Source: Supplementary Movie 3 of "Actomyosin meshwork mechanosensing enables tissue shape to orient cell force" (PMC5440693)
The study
The authors change the shape of the contracting ventral tissue, or of the whole embryo, in Drosophila at gastrulation (ventral furrow formation), and study tension and the actomyosin cytoskeleton.

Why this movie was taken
A small circular wound is a test of tension in the plane of the tissue. Three live embryos are stacked: top, Ctr-RNAi (control, Rh3 knockdown); middle, Spn27A-RNAi (more cells around the circumference take the ventral fate); bottom, Fat2-RNAi (knockdown in the mother's ovary gives rounder embryos). Magenta is Gap43::mCherry (membranes, a single apical slice); green is sqh::GFP (myosin II light chain, maximum projection of apical planes). A 2-photon laser wounds a 15 µm² circular region at the centre of each panel at the fifth time point. A yellow ellipse, drawn by the authors, approximates the wound 20 s after ablation; the last frame is labelled 20 s. Views are probably of the ventral surface, anterior left, as in the paper's figures. Frame interval and scale are not given for this movie.

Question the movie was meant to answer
How does the tissue around a circular wound move after the cut, what shape does the opening take, and how do the three genotypes compare?

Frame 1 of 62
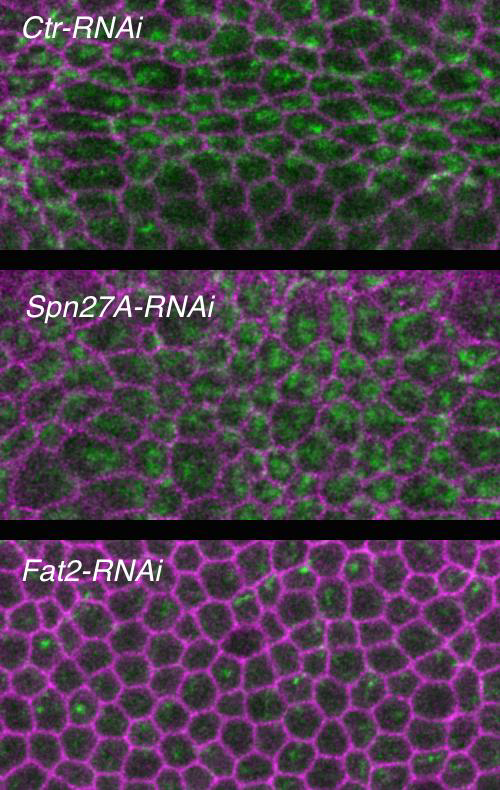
These are ventral epithelial cells of the gastrulating Drosophila embryo, the future mesoderm, which fold inward by shrinking their apices. From other work, Twist and Snail drive Fog and T48 signalling, RhoGEF2 and Rho1, which activate myosin II on a medial-apical actin meshwork. Its pulses pull on adherens junctions, linking cells into a contractile sheet. In a long, narrow domain, cells shorten more easily around the circumference than along the head-tail axis, where resistance should leave higher tension. The coming cut tests this: initial recoil reflects tension relative to friction, and the shape of the opening reports its anisotropy.

No wound exists yet. In the control, Gap43 outlines a band of cells already narrowed across the circumference and stretched lengthwise, with myosin patches on their apices; rounder, myosin-poor cells beside the band are probably at its lateral margin. In Spn27A-RNAi, myosin fills apices across nearly the whole field, as expected if the lost serpin lets Toll signalling spread; small constricted cells mix with large ones, without a strong common elongation. Fat2-RNAi cells remain fairly regular polygons with only scattered myosin foci, so this embryo is probably at an earlier stage of constriction, which could affect comparison of tension magnitude.

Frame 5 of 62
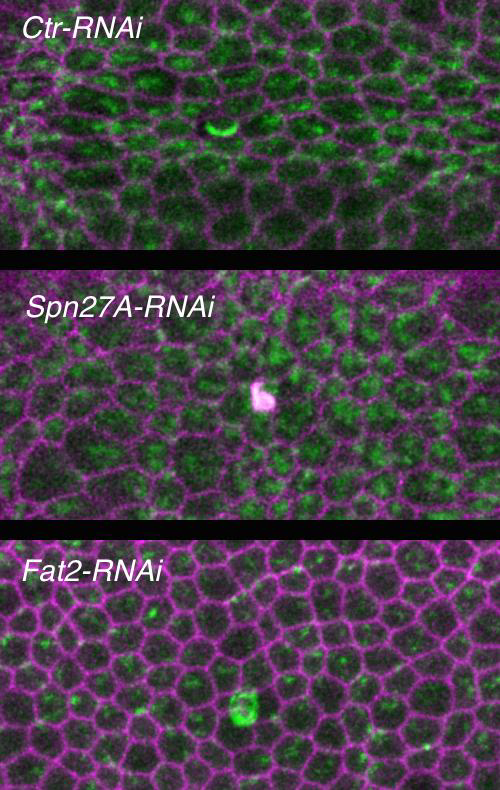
The laser is now severing the apical cortex at one spot in each sheet, and the control recoils at once along the head-tail axis. Within the frame of the cut, its Gap43 outlines on the head-ward and tail-ward sides separate by about 7%, while uncut parts of the same band shorten by about 1%. The circumferential sides move inward by about 4%. This control target lies within the lengthwise-stretched, myosin-rich band, so the jump fits release of higher lengthwise tension. In Spn27A-RNAi, cut among small constricted cells, and in Fat2-RNAi, cut among rounder polygons, no comparable outward jump is seen. The intense arc, blob and ring at the targets are probably laser-induced emission rather than myosin recruitment, because they appear within a single frame and match the cut site.

Before the cut, the control cells near the target were already constricting in one direction, narrowing around the circumference by about 2% per frame without changing in length. In Fat2-RNAi, one cell's diffuse apical myosin gathered into a compact focus, and more cells gained foci. This fits pulsed medial-apical contraction getting under way and supports an earlier stage for this embryo.

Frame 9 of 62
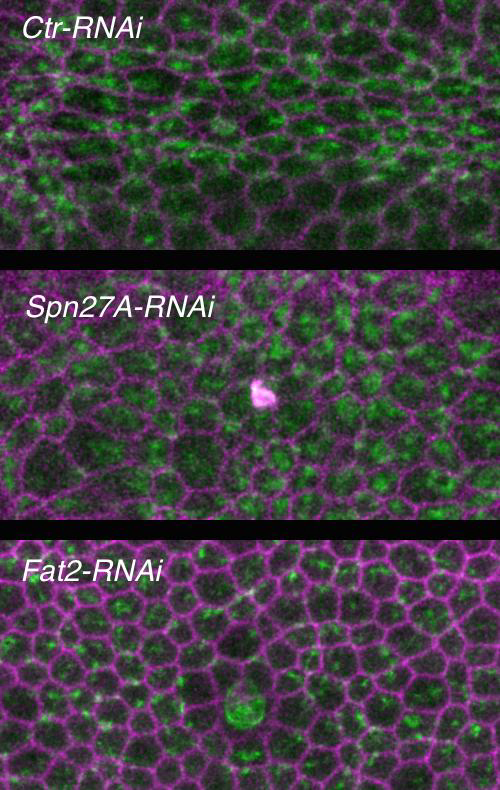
The control cortex has finished its fast recoil. Its wound stretches by about another 2% lengthwise in the first frame after the cut, then keeps nearly the same length, while its circumferential sides go on converging by about 2-4% per frame. Myosin-poor apices now lie head-ward and tail-ward of a small fading spot where the bright arc was, so the severed meshwork has probably retracted along the band. Continuing constriction would explain the inward motion from the flanks.

In Spn27A-RNAi, a compact bright body stays fixed in the tissue at the target, which fits burnt material better than myosin recruitment, and its neighbours show no clear opening. In Fat2-RNAi, the bright ring swells into a disc in one step, then dims. Neighbouring junctions do not move outward to match; those on the circumferential sides move slightly inward. The disc is therefore probably bulging or laser-damaged cytoplasm and should not be read as recoil. Gap43 outlines beside it are faint, so the true wound edge is unclear.

Away from the wound, Fat2-RNAi cells keep building myosin: foci and short streaks brighten across many apices, including distant ones. That probably reflects continuing developmental activation of contractility rather than a wound response.

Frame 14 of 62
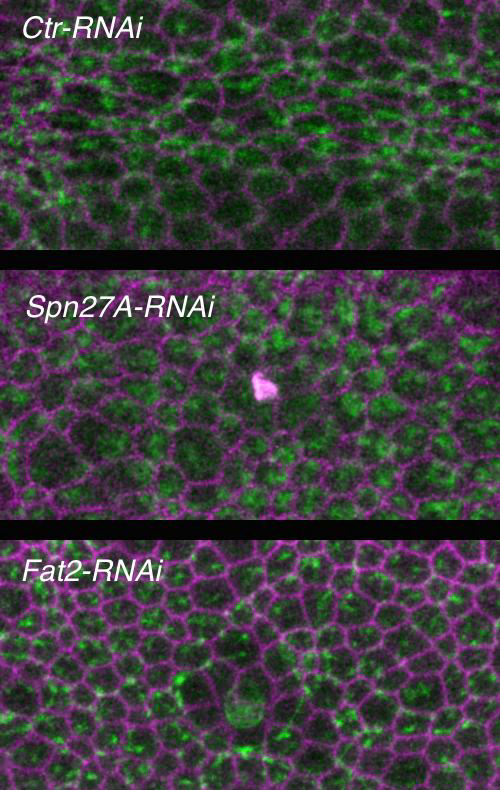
The control wound now has a direction: the severed cortex leaves a myosin-poor zone about twice as long head-to-tail as across, its faint central spot fading. Around it the tissue still lengthens slightly, while uncut parts of the band shorten along that axis. This fits retraction under higher lengthwise tension, although Gap43 borders cross the zone, so it is not an empty hole.

In Spn27A-RNAi, the apices around the burnt body begin to lose myosin and broaden, especially on its tail-ward side. The tissue there stops contracting in both directions while distant cells go on shortening lengthwise, so the release is slow and without a clear axis. The body drifts with its neighbours.

In Fat2-RNAi, myosin clears from the apices of several cells bordering the cut and gathers on their outer sides. A patch at one lateral rim narrows into a streak, and a second focus brightens at the far edge of a darkened neighbour. Intact cortex is probably pulling severed meshwork outward, although early recruitment or pulsing could contribute. These foci form no continuous ring. The tissue itself converges on the wound around the circumference, faster than elsewhere in the sheet, so no outward opening has begun. Farther away, foci keep shifting and strengthening, consistent with contractile pulses.

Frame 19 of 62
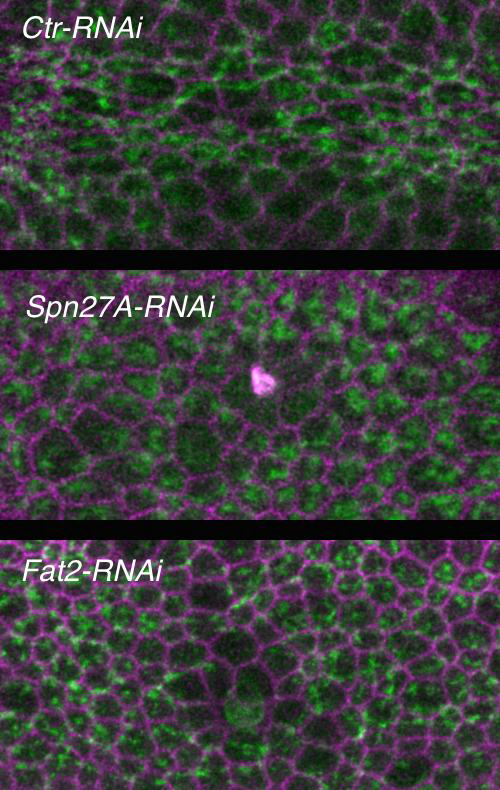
The Spn27A-RNAi wound opens as a patch: myosin is now nearly absent from broadened apices across several cell widths around and tail-ward of the burnt body, and the patch has no strong long axis. Gap43 still outlines cells within it, so cortex has probably relaxed or been damaged rather than the sheet torn. The slow appearance, without an initial jump, suggests that surrounding contraction stretches these cells once they stop pulling.

In the control, the myosin-poor zone lengthens to more than twice its width, and myosin on one flank lines up into a thin lengthwise streak. This may be cortex still bearing head-tail tension beside the cut.

The Fat2-RNAi sheet is losing contractile cortex beyond the target. Cells beside the wound, including one roughly two cell rows away, now have myosin-poor, comparatively wide apices with intact Gap43 outlines. They have probably relaxed and are being stretched by contracting tissue around them, although a pulse ending, or tissue tilting out of the imaged planes, could also dim their myosin. The strong focus at the outer edge of the darkened neighbour shrinks, and the lateral streak breaks into a diffuse patch. Such short-lived foci fit retracted meshwork or pulsing better than sustained wound recruitment.

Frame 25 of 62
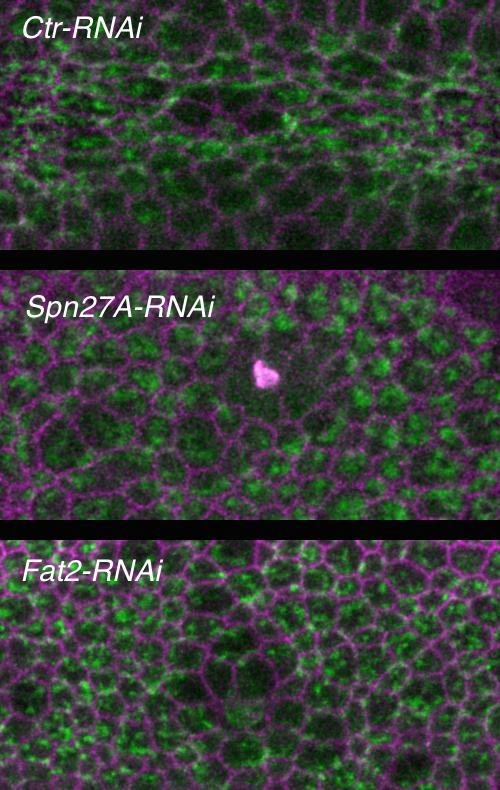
All three wounded regions are now widening in at least one direction while the cells around them contract. The control opens only lengthwise: tissue around its wound stretches along the head-tail axis and keeps narrowing across, whereas uncut parts of the band shorten both ways. Myosin gathers into a compact focus at the tail-ward end of the spindle-shaped, myosin-poor zone and a streak at the head-ward end. Retracting cortex under higher lengthwise tension would do this, though local pulsing could also make such foci and Gap43 borders persist inside.

In Spn27A-RNAi, the patch grows by a few percent in both directions, without an obvious long axis. Short myosin streaks begin to line up along its tail-ward lateral edge. Its inner outlines are faint, so relaxed or damaged cortex cannot be separated from tissue leaving the imaged apical slice.

In Fat2-RNAi, the earlier convergence reverses and the wounded region expands both lengthwise and across, as the disc almost fades and cells on one lateral side stay broad with intact borders. Some myosin returns to the apex just beside them and faintly to one farther out. Those cells therefore seem able to rebuild contractile cortex, so part of the earlier loss may have been pulsing or temporary relaxation.

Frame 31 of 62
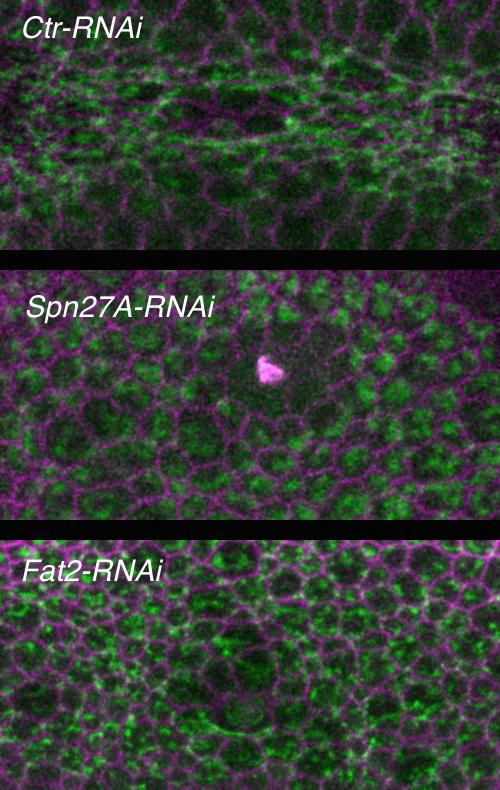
The cortex around all three wounds is being drawn into lines along the openings. In Fat2-RNAi, a short myosin streak at one lateral edge lengthens within a few frames into a thin arc hugging the fading disc. Existing meshwork may be pulled taut along the rim, or the wound may be recruiting myosin locally; without a reliable frame interval, speed cannot separate these, and the arc covers only one side. On the opposite lateral side, myosin coalesces into foci and then a streak, and a broad neighbour regains diffuse apical myosin. This strengthens the case that these cells are alive and only temporarily lost contractile cortex.

In the control, lengthwise myosin strands now flank the myosin-poor apices on both sides, enclosing a spindle-shaped zone more than twice as long as wide, with the tail-ward focus at its tip. This fits higher head-tail tension, although Gap43 borders persist inside it.

The Spn27A-RNAi patch stays roughly round but enlarges slightly. Myosin streaks line up in a broken arc along its tail-ward lateral edge, as cortex would if surrounding contraction pulled it taut, though recruitment to the edge is also possible.

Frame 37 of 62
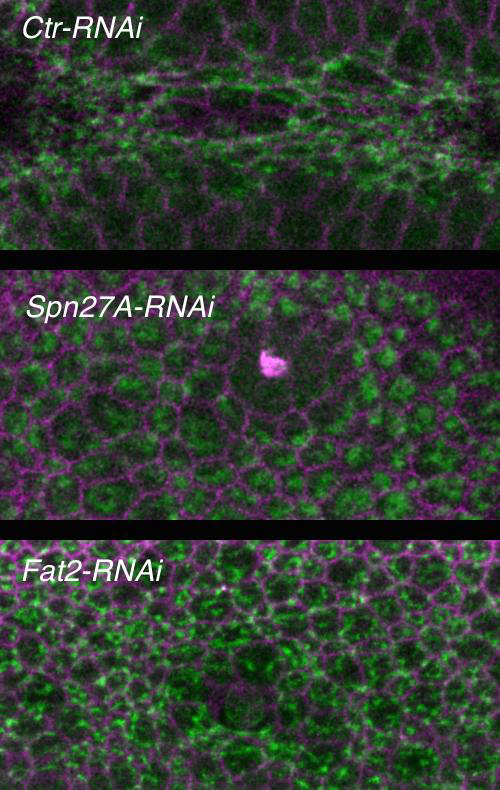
The control wound holds its lengthwise spindle shape and still lengthens slightly: myosin strands run along both flanks while the tail-ward focus fades. Strands that outlast a focus fit cortex under sustained head-tail tension better than a single pulse, although Gap43 borders still cross the myosin-poor zone, so it is not simply an empty hole. The band also dims toward both ends of the view, probably because furrowing tissue is starting to sink below the imaged apical planes.

In Fat2-RNAi, the arc along one lateral rim thins and loses brightness but persists beside the disc, with scattered patches outside it. It therefore looks more stable than the medial foci around it, while still covering only one side. On the opposite side of the wound, myosin regathers as short streaks, and the broad neighbour's diffuse signal thins as small foci appear, as in continuing pulses.

In Spn27A-RNAi, Gap43 outlines within the patch become somewhat easier to trace, enclosing large, rounded, myosin-poor apices without a clear long axis. Myosin-rich cells and short edge streaks now border the patch on several sides. This is compatible with nearly even tension, although the relaxed tissue could also be bulging or sinking.

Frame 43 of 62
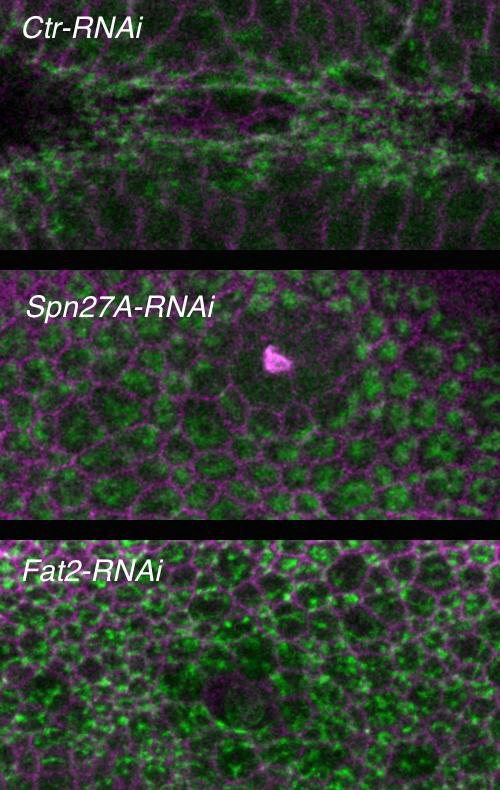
In the Fat2-RNAi sheet, contraction is becoming uneven well away from the cut. Several cells up to a few rows from the wound have lost medial myosin and show broad, dark apices inside intact Gap43 outlines, while smaller neighbours hold bright foci, some at shared borders. Strongly contracting cells are probably stretching those between pulses, since this spread looks too patchy for recoil from one wound. The broad cell beside the cut regains diffuse myosin and looks somewhat smaller, as if pulling again. The thin myosin line along one lateral rim persists, but only on that side. A myosin-free patch with hazy Gap43 signal becomes distinct beside the disc; this is probably the damaged cell or its collapsed membrane.

In the control, the flanking strands persist and the spindle keeps its lengthwise shape, while the band dims further at its head-ward end, consistent with continued sinking.

In Spn27A-RNAi, the patch widens further and stays roughly round, while its inner outlines fade again. Myosin streaks now form a broken arc along one lateral half of its edge, so relaxed tissue is increasingly set apart from the contractile surround.

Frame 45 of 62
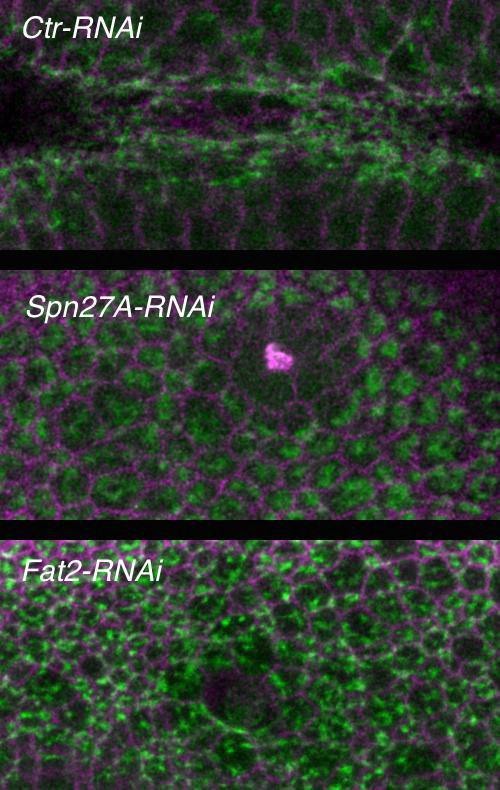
The Fat2-RNAi wound is gaining a more coherent edge: the thin myosin line along one lateral rim is now a continuous arc curving up one side of the disc and the adjoining myosin-free patch. Existing cortex may be aligning under tension along the rim, but because the line keeps its place while medial foci around it turn over, local wound-induced recruitment is also plausible. The opposite rim has no matching cable. The myosin-depleted zone inside is roughly round, as expected if tension is similar in both directions, although the fading disc still obscures its true edge. The broad cell beside it keeps diffuse myosin and foci.

In the control, the flanking strands still bound a narrow lengthwise zone, which is becoming narrower as the band folds. In Spn27A-RNAi, the large patch around the burnt body keeps its rounded shape and its one-sided broken arc, with no clear change over these two frames.

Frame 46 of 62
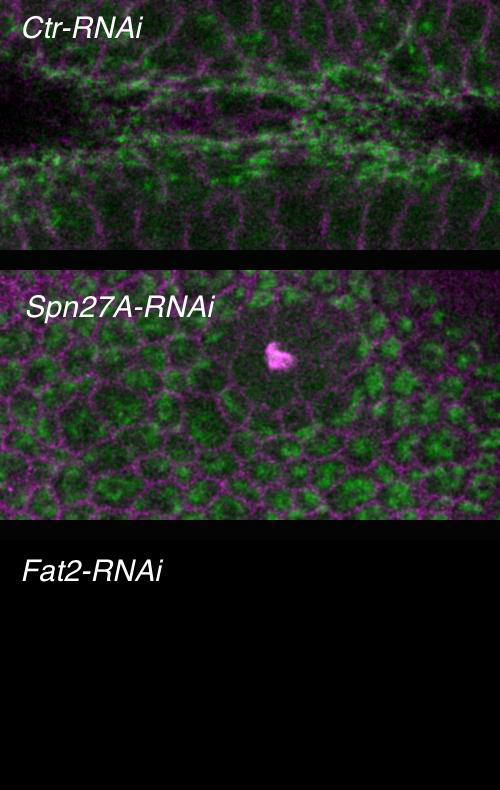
The Fat2-RNAi record simply stops here: its whole panel goes blank in one frame, myosin and membranes together, so this is the end of that recording and not a response of the embryo. The last view of that wound is therefore a roughly round, myosin-depleted zone with an arc along one lateral rim only. Whether the arc would have matured into a closed purse string cannot be known from this movie. The three embryos were evidently not recorded for the same number of frames, and their frame intervals may also differ, so equal frame numbers need not mean equal times after wounding.

The two remaining sheets hardly change over this single step. In the control, myosin strands still flank the lengthwise spindle. In Spn27A-RNAi, the large, rounded, myosin-poor patch still shows no clear long axis.

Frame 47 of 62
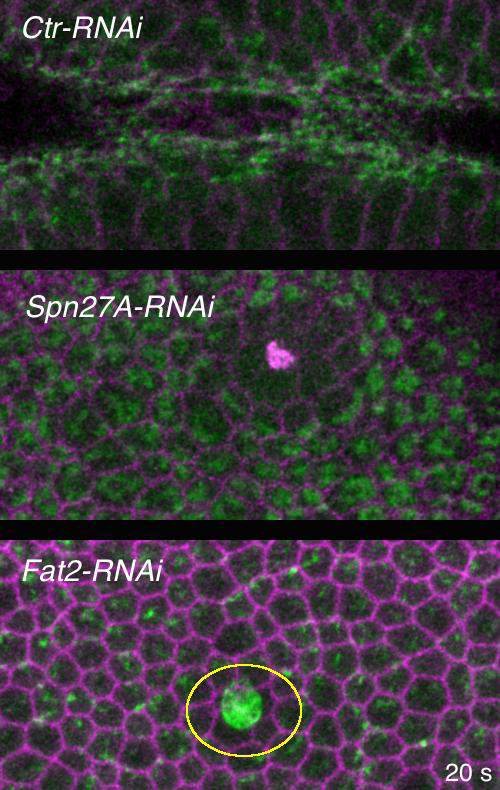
The returning Fat2-RNAi panel is not a resumed response: it is an annotated still labelled 20 s, and it shows the tissue as it was one frame after the cut, with the disc bright, membranes crisp and myosin in sparse foci. If the label counts from the cut, this embryo was imaged at intervals of up to about 20 s. Its arc, which became clear more than 20 frames after the cut, then probably formed minutes after wounding. That leaves time for wound-induced recruitment, though the arc never encircled the wound.

The authors' ellipse is only modestly longer along the presumed head-tail axis, by about a quarter, so the marked opening is slightly anisotropic rather than strictly round. That is expected if tension is nearly balanced in a rounder embryo; in other work, cells of round Fat2-RNAi embryos constrict evenly in both directions (PMC7054018). The ellipse takes in a ring of myosin-poor neighbours whose Gap43 borders remain visible, and those borders had not yet moved outward in this frame. It therefore approximates weakened cortex rather than a clean hole or a measured retraction.

The control spindle and the Spn27A-RNAi patch do not visibly change.

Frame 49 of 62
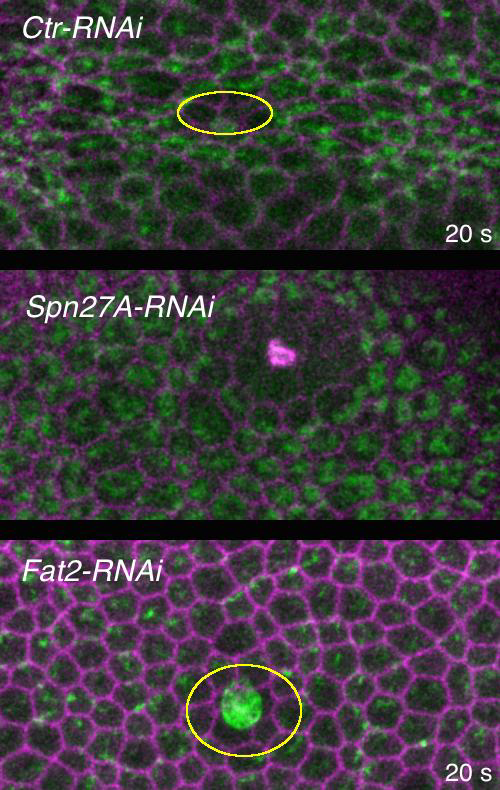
The control recording has ended, and the authors' 20 s still that replaces it shows the wound while the mesoderm was still a flat, contracting sheet. It is the tenth frame after the cut, so this embryo was imaged about every 2 s if the label counts from the cut, and the live record ran to roughly 84 s. The ellipse is a little over twice as long head-to-tail as across, against about a quarter longer in Fat2-RNAi, and matches the lengthwise myosin-poor zone and the immediate lengthwise recoil. The severed control cortex therefore recoils mainly along the head-tail axis, as expected if tension is higher there in a long, narrow domain. The ellipse encloses myosin-poor cortex with Gap43 borders still visible, not an empty hole.

The spindle later became about four times as long as wide while the band sank at both ends, so its late shape mixes recoil with folding, and the long flanking strands probably became lips of the furrow. The lateral cells, rounder at 20 s, were drawn out toward the midline, which fits that inward pull. The wounded stretch sank less than the ends in view, perhaps because cut cortex folds late.

Spn27A-RNAi does not visibly change.

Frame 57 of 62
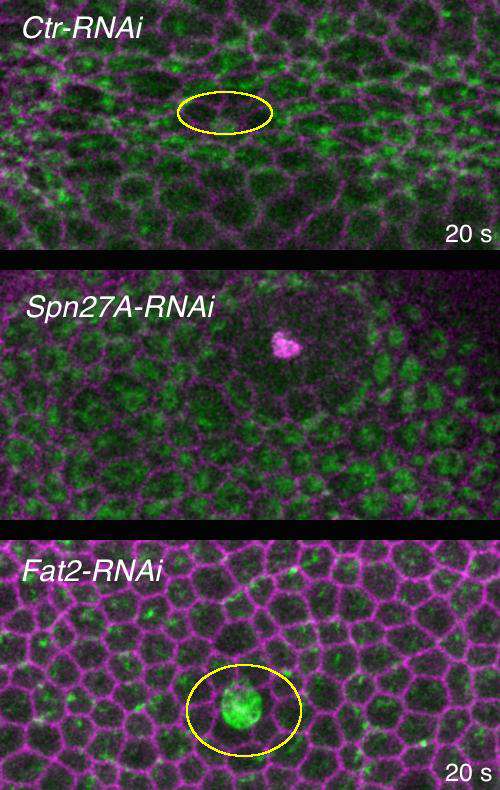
The Spn27A-RNAi sheet, the only recording still running, keeps a relaxed or damaged patch several cells wide inside a contractile surround, and myosin stays organised along much of its boundary. The streaks on the patch's tail-ward lateral side have joined with a thinner line curving round the head-ward side, making a broken arc over about half the edge. The small apices just inside keep faint, traceable Gap43 outlines but little myosin, while cells outside hold medial myosin. Surrounding contraction is probably pulling cortex taut along this edge. Because this is probably well past 20 s, wound-induced recruitment is also plausible, though there is no closed purse string.

The burnt body and neighbouring cells drift together and the patch now hardly changes in size, so its growth has nearly stopped. The near-circular boundary fits similar tension in both directions in a widened contractile domain, but tissue bulging or sinking out of the imaged planes could also darken the patch. The control and Fat2-RNAi stills add nothing new.

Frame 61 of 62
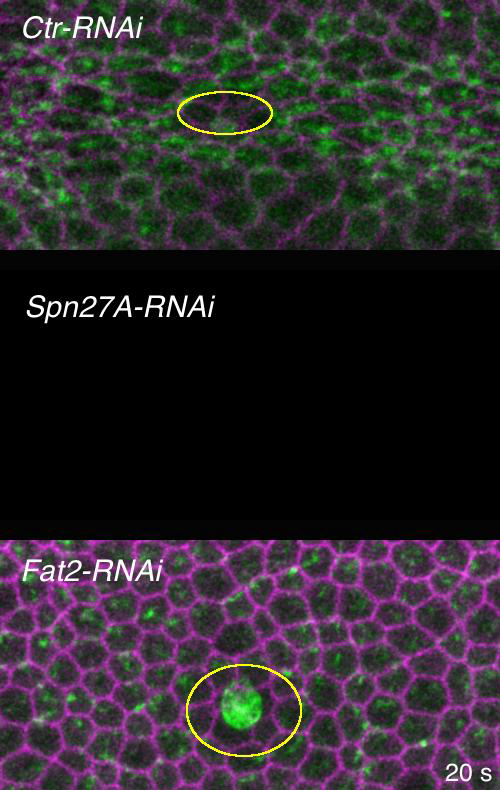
The Spn27A-RNAi sheet holds a near-circular, myosin-poor patch up to its last view, with contractile cells still around it. In these final frames a thin, broken myosin line follows about half of the boundary, on one lateral side, while the rest of the edge has only separate medial patches in the bordering cells. The wound was therefore not enclosed by a continuous purse string when recording stopped. The cells beyond it keep medial myosin and nearly constant apical shapes, and they drift slightly together with the burnt body, so the boundary is neither visibly recoiling nor closing over this short stretch. The panel then goes blank because the recording ends.

The patch's roundness fits balanced in-plane tension in a widened mesoderm, where no narrow domain makes shortening easier across the circumference. However, the control showed that late shapes can mix recoil with tissue folding, so this late outline cannot stand in for the 20 s opening. The control and Fat2-RNAi stills are unchanged.

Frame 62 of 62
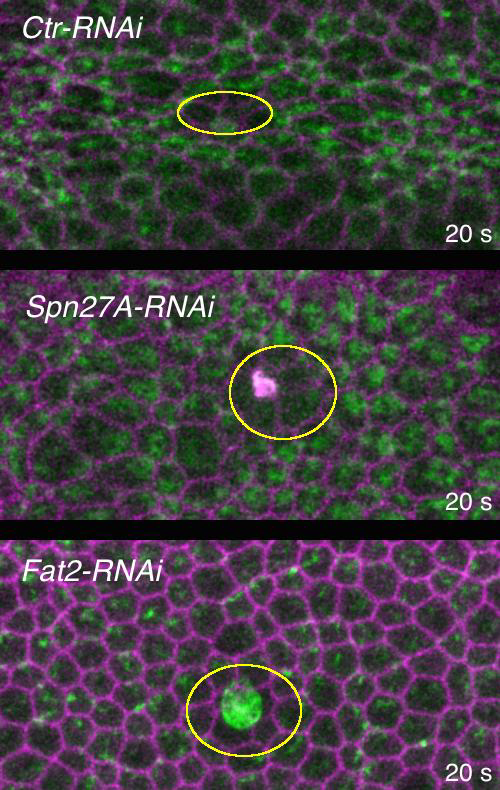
The Spn27A-RNAi sheet opens almost evenly in both directions: in the authors' 20 s still, which replaces the blank panel, the ellipse is only about an eighth longer head-to-tail than across. The control's is a little over twice as long as wide, and Fat2-RNAi's about a quarter longer. If the panels share a scale, the ellipses are similar in length, within about a fifth, but both altered embryos open about twice as far across the circumference. This fits widened mesoderm or a rounder embryo letting circumferential tension approach head-tail tension, probably because cells can no longer shorten so easily that way.

The still is the eleventh frame after the cut, so this embryo was imaged about every 1.8 s if the label counts from the cut, close to the control's 2 s but unlike Fat2-RNAi, whose 20 s view is the first frame after cutting. The patch went on growing in both directions for roughly another minute before levelling off.

The ellipse encloses myosin-poor apices with faint Gap43 borders, ringed by cells rich in medial myosin, so it again marks relaxed cortex rather than an empty hole. With one embryo per genotype, probably at different stages, shape supports a change in anisotropy, not absolute tension.

